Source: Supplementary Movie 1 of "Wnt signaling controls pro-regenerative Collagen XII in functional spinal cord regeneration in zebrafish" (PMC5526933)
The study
The authors cut the spinal cord of anaesthetised zebrafish larvae at 3 days post-fertilization, follow axon regrowth and recovery of swimming, and test what Wnt/β-catenin signalling and the extracellular matrix of the lesion site do in it.

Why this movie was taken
It is part of the basic description of the lesion site, before any pathway manipulation. A living double-transgenic larva, mounted in agarose, was imaged by time-lapse microscopy. Xla.Tubb:DsRED (red) labels neurons and their processes; her4.3:EGFP (green) labels astroglia-like cells and their processes. Three stacked panels show the same field: red on top, green in the middle, merged at the bottom. Dorsal view, rostral to the left. The printed clock gives time post-lesion in hours and minutes, from 06:30 to 21:40; with 92 frames this is about 10 min per frame. The time-lapse images were denoised by software. No scale bar is visible.

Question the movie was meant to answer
How do neuronal and astroglia-like processes behave at the lesion site over time, and how do they relate to each other in space?

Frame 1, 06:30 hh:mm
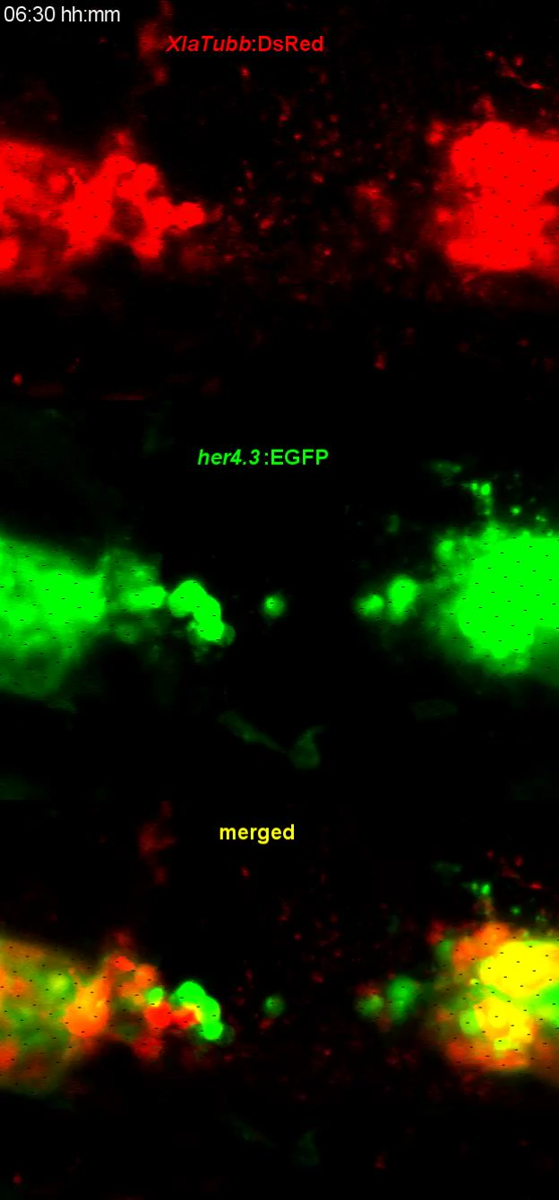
The larval spinal cord is a tube of neurons and ependymo-radial glia. The neurons' axons run lengthwise and carry swimming commands from the brain. The glia line the central canal, send radial processes to the cord surface and, in zebrafish, also act as progenitors. Transection severs the descending and ascending axons. Unlike mammals, larval zebrafish are known to regrow axons across the injury within about two days. What the movie can test is whether glial processes lead, follow or ignore the axons.

At 6.5 hours the cord is still fully interrupted. The rostral and caudal stumps both contain dense Xla.Tubb:DsRED neurons and her4.3:EGFP glia, and no continuous process of either type joins them. The rostral stump tapers into a cluster of rounded DsRED-positive profiles, with rounded EGFP-positive cells just beyond them and one more isolated in the gap; a few others lie ahead of the caudal stump. These are probably displaced or dying cells, since they lack visible processes, though living cells that have rounded up are possible. DsRED-positive specks scattered through the gap are probably fragments of cut axons and dead neurons, some perhaps already inside phagocytes, which are unlabelled here. Signal in the stumps is saturated, so fine processes within them cannot be resolved.

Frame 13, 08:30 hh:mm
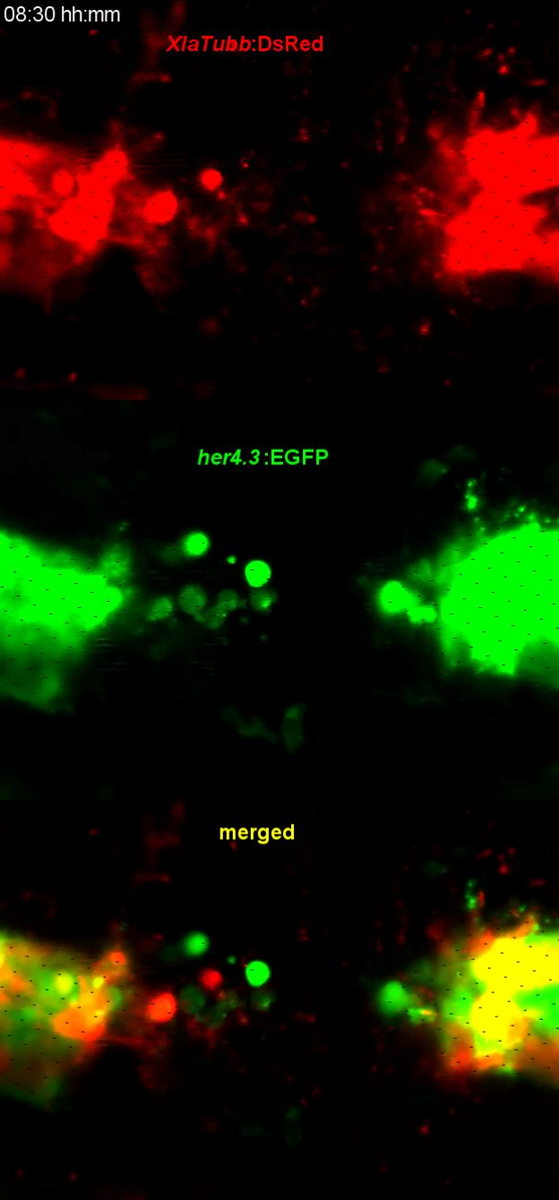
The lesion site is still shedding and clearing damaged cells, and neither axons nor glial processes have crossed it. The rounded cells ahead of the rostral stump break apart as a group. Two DsRED-positive profiles separate from it, one moving farther into the gap, and the clustered EGFP-positive cells spread out while staying round and without visible processes. Between 07:30 and 07:50 one bright EGFP cell is lost from view, and dim, grainy profiles and small specks appear nearby. This favours death and fragmentation over healthy migration, though a shift in depth could contribute. The movement is probably passive, or due to unlabelled phagocytes pushing and engulfing the cells; macrophages and neutrophils are known to enter such lesions within hours.

DsRED-positive debris in mid-gap has thinned, consistent with clearance. The caudal stump's DsRED edge has become more ragged, with short projections that could be early neurite sprouts, but they are too short and blurred to call regrowth.

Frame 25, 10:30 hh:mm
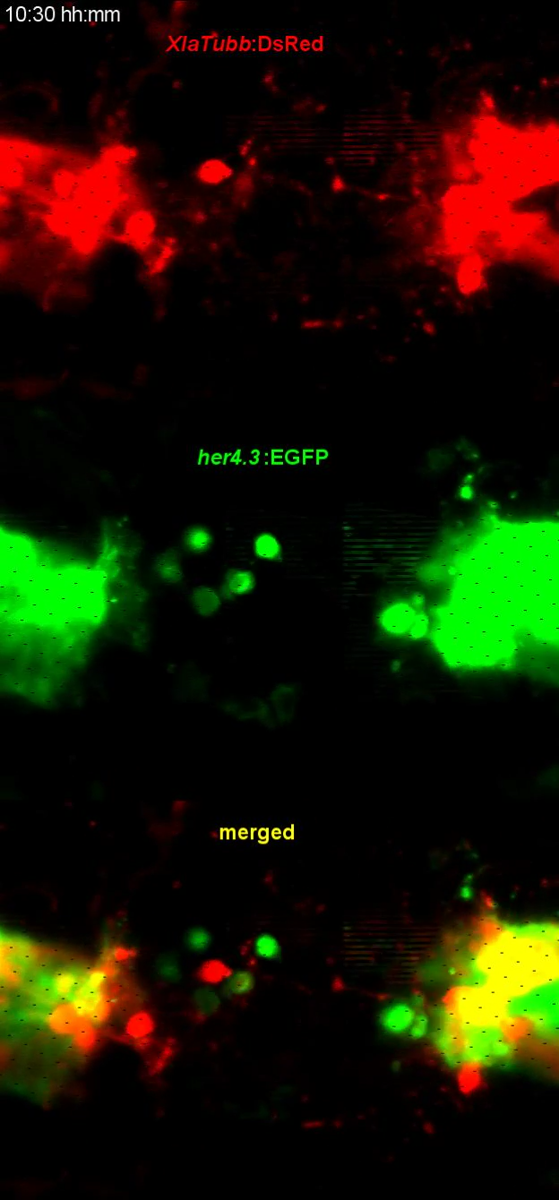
The first convincing neuronal outgrowth enters the lesion, coming from the caudal stump. A DsRED-positive, spindle-shaped swelling leaves the stump's edge at 08:40, puts out and withdraws a fine leading extension between 08:50 and 09:10, and advances until 09:30 with a thin process trailing back to the stump. The spindle then stays put while the neurite grows on from its front: by 10:10 a second swelling marks a new tip farther rostrally, which holds to 10:30. This strengthens the earlier suspicion of sprouting. The tip is probably a growth cone whose actin-rich edge probes the debris-filled gap while microtubules extend the axon behind it, and the stationary spindle is probably a varicosity on the shaft. A migrating neuron or a phagocyte carrying DsRED debris is less likely, because the swellings stay strung on one process. Other thin DsRED strands lie in the gap, but no continuous bridge is visible.

No her4.3:EGFP process accompanies this neurite, so here neuronal growth does not visibly depend on a glial lead, although very faint processes could be missed; the parallel stripes beside the caudal stump are scan artefact. The rostral glial edge shows only a short, fine fringe. The isolated EGFP cells remain round, and the dim, grainy group becomes fewer, consistent with continuing clearance.

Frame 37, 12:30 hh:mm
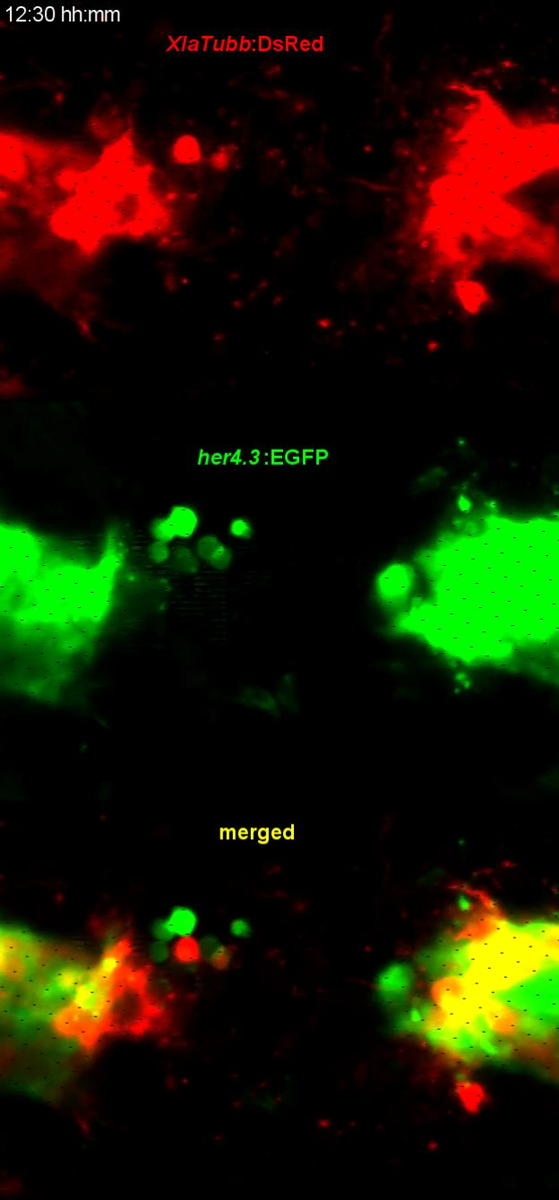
Neuronal growth is still tentative, but the first caudal neurite is not lost: its leading end goes while its shaft stays. The DsRED-positive tip swelling creeps rostrally by about its own width, dims from 11:10, and by 12:00 has parted from the shaft and faded. A faint shaft still runs from the caudal stump into the gap at 12:30. The tip probably stalled and broke off or withdrew, though it may have left the focal plane; the lasting shaft supports the neurite reading. Other short DsRED projections appear around the caudal stump, suggesting continued probing.

At the rostral stump, a bright round DsRED cell is lost by 10:50, and an irregular DsRED-positive front spreads beyond the her4.3:EGFP edge. This could be sprouting neurites or loosened neurons; either way, neuronal material lies ahead of detectable glia at the front. The stump's flank differs: two fine DsRED processes are visible there by 12:20, and a faint EGFP strand lies along one of them from about the same time, so glia can accompany a neurite early.

The rounded EGFP and DsRED cells draw back toward the rostral stump and pack together, most abruptly between 11:10 and 11:30. Unlabelled phagocytes or tissue contraction could gather them, but a focus shift may contribute to the sudden brightening.

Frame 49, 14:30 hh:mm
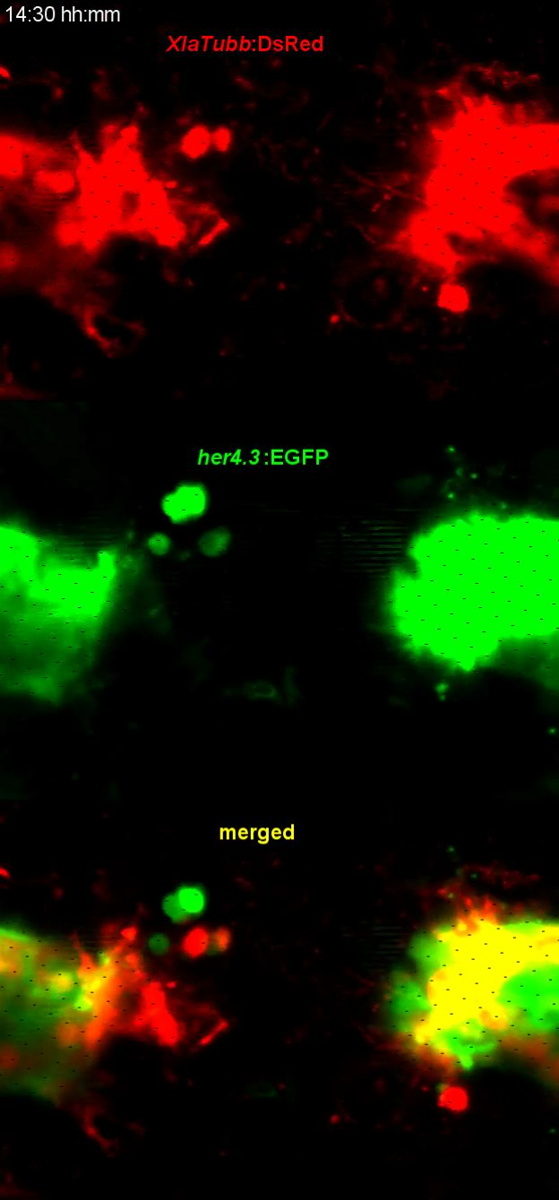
The rostral stump now sends out neurites of its own, so both cut ends are probing the lesion. From the irregular DsRED front I was unsure about at 12:30, a thin process emerges by 13:30 and reaches into the gap with a swollen tip by 13:50, then pulls back slightly and becomes an angular, forked shape by 14:30. This favours sprouting over loosened neurons alone: the tip is probably a growth cone that extends, stalls and turns. A rounded DsRED body bulges beside it at 13:40 to 13:50 and is then lost from view, so displaced neurons may still lie there. On the stump's flank, the longer DsRED process extends until about 13:10, then shortens and branches.

At the caudal stump, a lateral neurite extends rostrally until about 13:30 but is largely lost by 14:10, while the faint shaft of the first caudal neurite persists and short, fine DsRED projections fringe the edge. Growth is thus still exploratory, with no bridge.

No EGFP process accompanies the gap-directed rostral neurite or the longer flank one. The neighbouring flank neurite does carry a faint EGFP strand, which dims after 14:00, so glial company varies between neurites. The isolated EGFP cell fades gradually and is gone by 13:50, through death and clearance or a slow shift in depth. The rounded EGFP cell at the caudal edge loses its distinct outline, perhaps rejoining the stump or shifting in depth.

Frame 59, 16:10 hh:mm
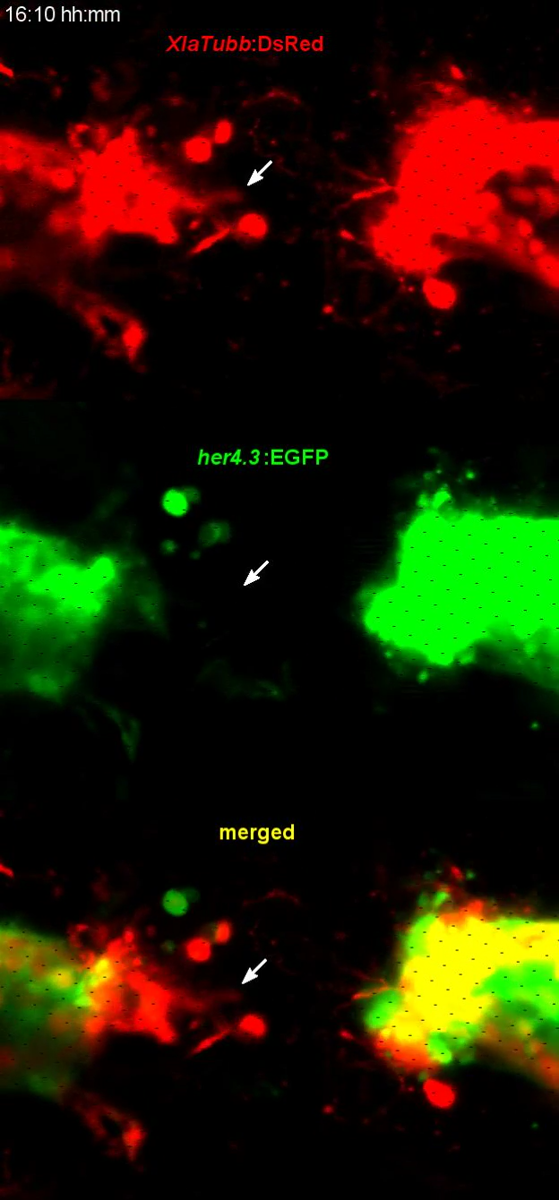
The rostral stump is now pushing a broader neuronal process into the lesion without detectable glia. At the arrow, a DsRED-positive process appears by 15:40 and persists to 16:10, while her4.3:EGFP is absent at its tip. This is probably one or several regrowing axons.

The forked structure beside it now looks less like a lone growth cone: a round DsRED body lies next to it by 15:10, then moves to its far end by 15:40 and beyond, trailing a thin process. It is probably a displaced or migrating neuron, though a large swelling on a severed neurite is possible.

At the caudal stump, a hooked neurite emerges by 15:10, beside the older faint shaft that still reaches into the gap, then straightens and points rostrally by 15:50, consistent with steering. The caudal EGFP edge also bulges forward, together with DsRED tissue, partly through tissue shift.

At the rostral flank, the faint EGFP strand that had almost faded becomes visible again by 15:10 and brightens by 15:40 along DsRED processes that were already there and now form a loop. Bleed-through is unlikely, since the brighter DsRED body lacks EGFP, so glia share the path of neurites here.

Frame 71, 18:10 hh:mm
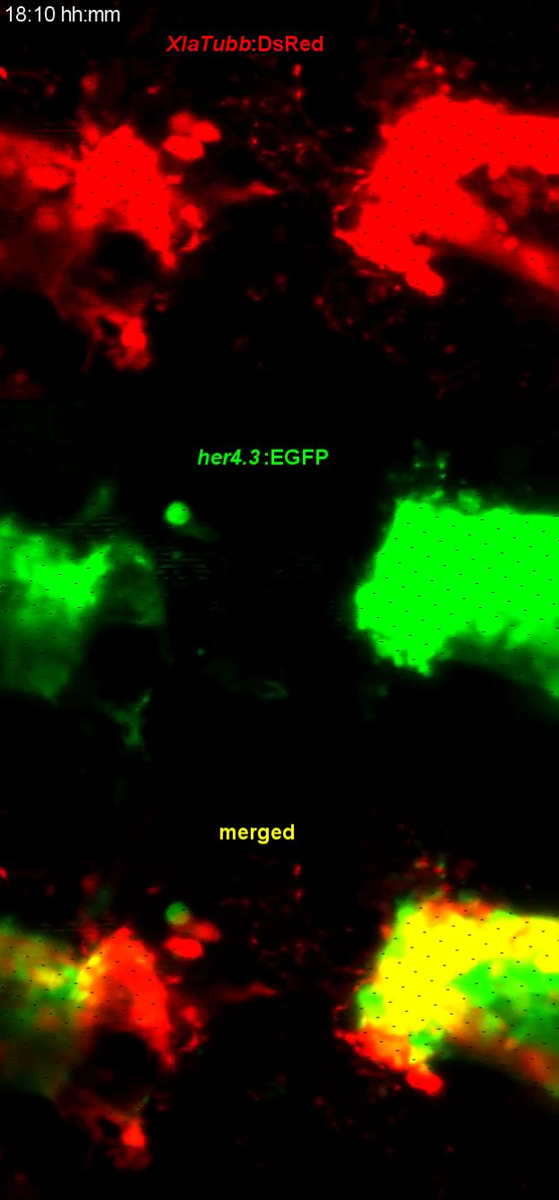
The rostral neurite at the arrow is now established: it advances and holds its ground, which the earlier rostral probes did not. Its broad end stays put until 16:30, a fine strand appears ahead of it by 16:40, and the bright tip lies farther caudally by 16:50; it then gains little and wavers to 18:10. Such surge-and-pause growth is typical of growth cones testing their substrate. No her4.3:EGFP process is detectable along it, so this neurite still advances ahead of visible glia.

The round DsRED body beside it draws back toward the stump by more than half its own width between 16:10 and 16:40, shrinking as it goes, and is gone by 16:50; its spindle-shaped partner stays close beside the stump. Retraction into the stump, death or engulfment could explain this. Because it vanishes as the neurite's tip jumps, a small depth shift may contribute to both, so its identity stays open.

At the caudal stump, the forked neurites bend and shorten, while DsRED tissue at the edge pushes slightly rostrally. Beaded DsRED specks multiply in the gap; some line up as looping strands and are probably fine neurites, others may be debris. No continuous bridge is clear.

At the rostral flank, the EGFP strands become brighter and branched along the DsRED process, strengthening the case that glia and neurites share a path there.

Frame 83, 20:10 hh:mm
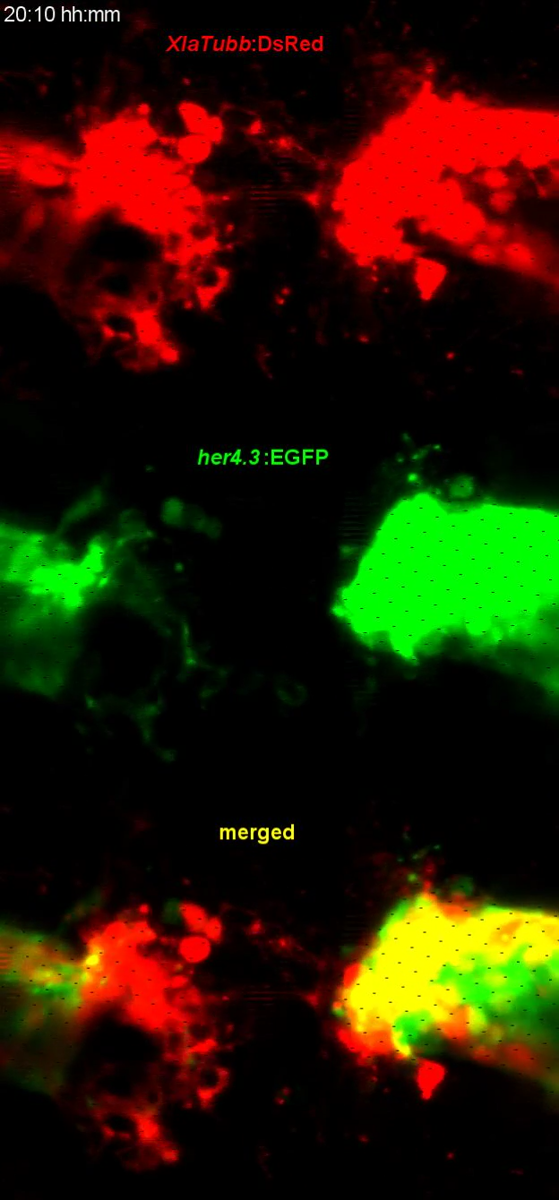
The first neuronal bridge now appears to span the lesion. The rostral neurite leaves its pause, shows a forked end by 18:30, and by 18:50 favours one branch, which angles toward the caudal stump. By 19:10 it reaches small DsRED-positive protrusions there, and it keeps this position to 20:10, although its middle stretch dims. A growth cone probably sampled two directions and stabilised one, perhaps after meeting caudal neurites or the stump surface. The other arm lies where a fine beaded DsRED strand already ran, so it could instead be contact with that strand. The contact could be overlap in depth, and the movie cannot show synapses. The caudal edge also pushes slightly rostrally, so tissue movement helps close the last distance.

her4.3:EGFP is undetectable along this neurite across the gap, so axons can cross without a visible glial bridge. At the rostral stump, an EGFP process extends around the edge of a dark hollow from 18:20, thickens by 18:50 and forks by 19:30, overlapping DsRED processes that branch and loop. Glia are extending too, but remain far short of the caudal stump.

The round EGFP cell there dims abruptly at 19:00, leaving a faint profile in the same place. It could have lost its EGFP through death or shifted in depth; without visible fragmentation neither is favoured.

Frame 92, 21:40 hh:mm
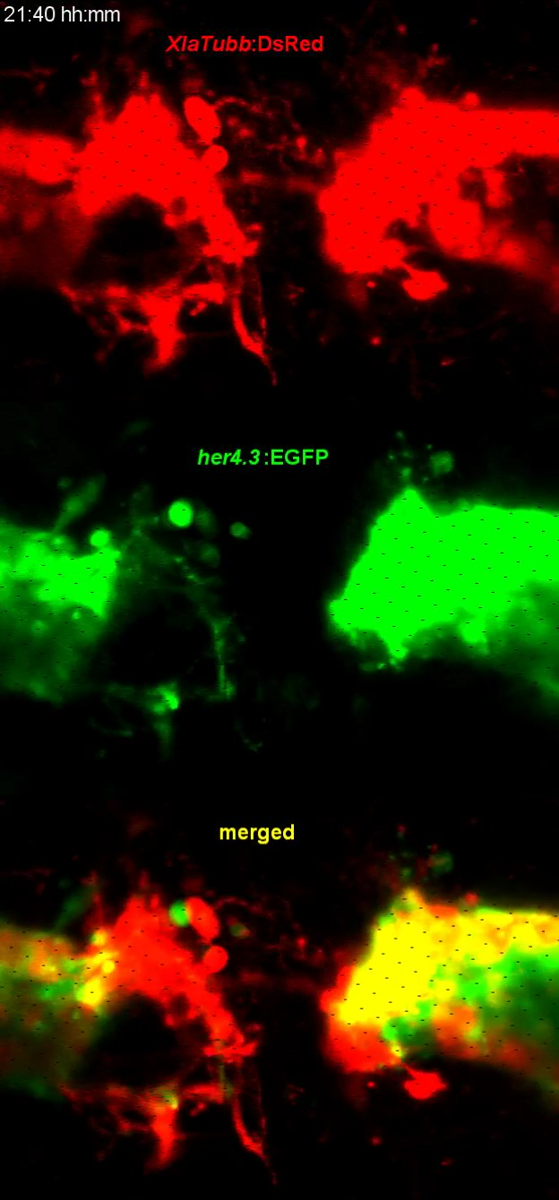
The neuronal bridge holds, and the rostral stump keeps sending out axons, so one crossing does not end outgrowth. The DsRED-positive strand, thin and dim in its middle until 20:50, becomes a more continuous, broader band by 21:10 and persists to 21:40. This strengthens the bridge reading and could mean more axons are joining the first, though a depth shift could also broaden it.

At the rostral flank, a new DsRED process emerges by 20:30 and lengthens quickly until 20:50. A thinner, beaded one appears beside it, and by 21:20 their ends converge on a faint strand that already lay ahead. Later axons probably adhere to an earlier one and fasciculate, but they angle away from the direct route to the caudal stump.

her4.3:EGFP strands brighten into an arc by 21:10, following DsRED processes near the stump. A faint EGFP speck then appears on the thin beaded neurite, and from 21:20 a fine EGFP curve marks the place where the two neurites converge, about half an hour after the first neurite reached it. Bleed-through is unlikely, since equally bright stretches of the neurite lacked EGFP, so fine glial processes probably follow these axons.

A bright round EGFP cell is back beside the rostral stump by 21:00, near where one dimmed at 19:00, so that dimming was more likely a depth change than a death, unless this is another cell. The bridge itself still lacks detectable EGFP at 21:40, arguing against a required glial bridge; function remains untested here.

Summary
Transection cuts the axons linking brain and trunk; repair needs new growth between the stumps. Debris is cleared alongside, but in larvae blocking phagocytosis raised debris without impairing bridging (PMC6220182). At 06:30 neurons and ependymo-radial glia are fully interrupted, with rounded cells and DsRED fragments in the gap. Some rounded cells fragment or dim by 08:30, consistent with death and clearance by unlabelled phagocytes. A caudal neurite leaves the stump at 08:40 and extends to 10:10; its tip fades by 12:00, but its shaft remains visible beyond 16:10. Both stumps send unstable neurites by 14:30. From 15:40 a rostral process persists, surges and pauses through 18:10, forks by 18:30 and apparently meets caudal neuronal tissue by 19:10. This bridge broadens by 21:10 and lasts to 21:40. Meanwhile the caudal stump advances rostrally, so the bridge crosses a narrowed gap. At the rostral flank, a faint EGFP strand lies along one DsRED process by 12:20, fades, then returns by 15:10, brightens and branches. Neuronal repair thus looks like repeated probing followed by stabilisation, with glial strands on some paths but not on the bridge.

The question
Neuronal processes repeatedly extend, retract and turn, and at least one apparently crosses. Fine her4.3:EGFP processes stay on the rostral side, mostly beside DsRED processes. Their relation to neurites varies: one flank neurite has a faint EGFP strand almost from its first appearance, its brighter neighbour has none, and the late flank neurites gain EGFP only about half an hour after growing. The gap-directed neurite lacks detectable glia at 16:10 and 18:10, as does the apparent bridge from 19:10 to 21:40, so axons seem not to need a continuous glial bridge here. This fits larval work in which astroglia-like processes cross slightly later (PMC6220182). At the caudal stump, however, glia and neurons advance together as a mass, so neurons do not clearly lead there. The answer is partial: this is one larva, saturation hides processes within the stumps, contact could be overlap in depth, and faint glia could be missed.

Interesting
First, the caudal EGFP and DsRED edges move rostrally together between 10:30 and 21:40, while the bright rostral EGFP edge barely moves. The rostral DsRED front also advances, and the gap between DsRED fronts falls to about a third. Tissue swelling, contraction or collective migration could be narrowing it. I am fairly sure of the movement, not its cause; nuclear tracking, division labelling and myosin inhibition would help.

Second, a dark hollow at the rostral stump becomes bordered by DsRED processes and an EGFP arc by 21:40, with some neurites bending away from the direct route. It could be fluid, a widened canal or unlabelled cells that deflect axons. The hollow is clear, its identity unknown; a membrane label, injected dextran and macrophage reporters could distinguish these.

Third, rounded EGFP and DsRED cells are still present near the rostral stump at 21:40, though others vanished. One EGFP cell dims at 19:00 and a bright one is back in nearly the same place by 21:00, so disappearance alone does not prove death. They could be surviving displaced cells, dying cells or phagocytosed material. I have low confidence in any single fate; photoconversion tracking with annexin V and macrophage reporters would test it.

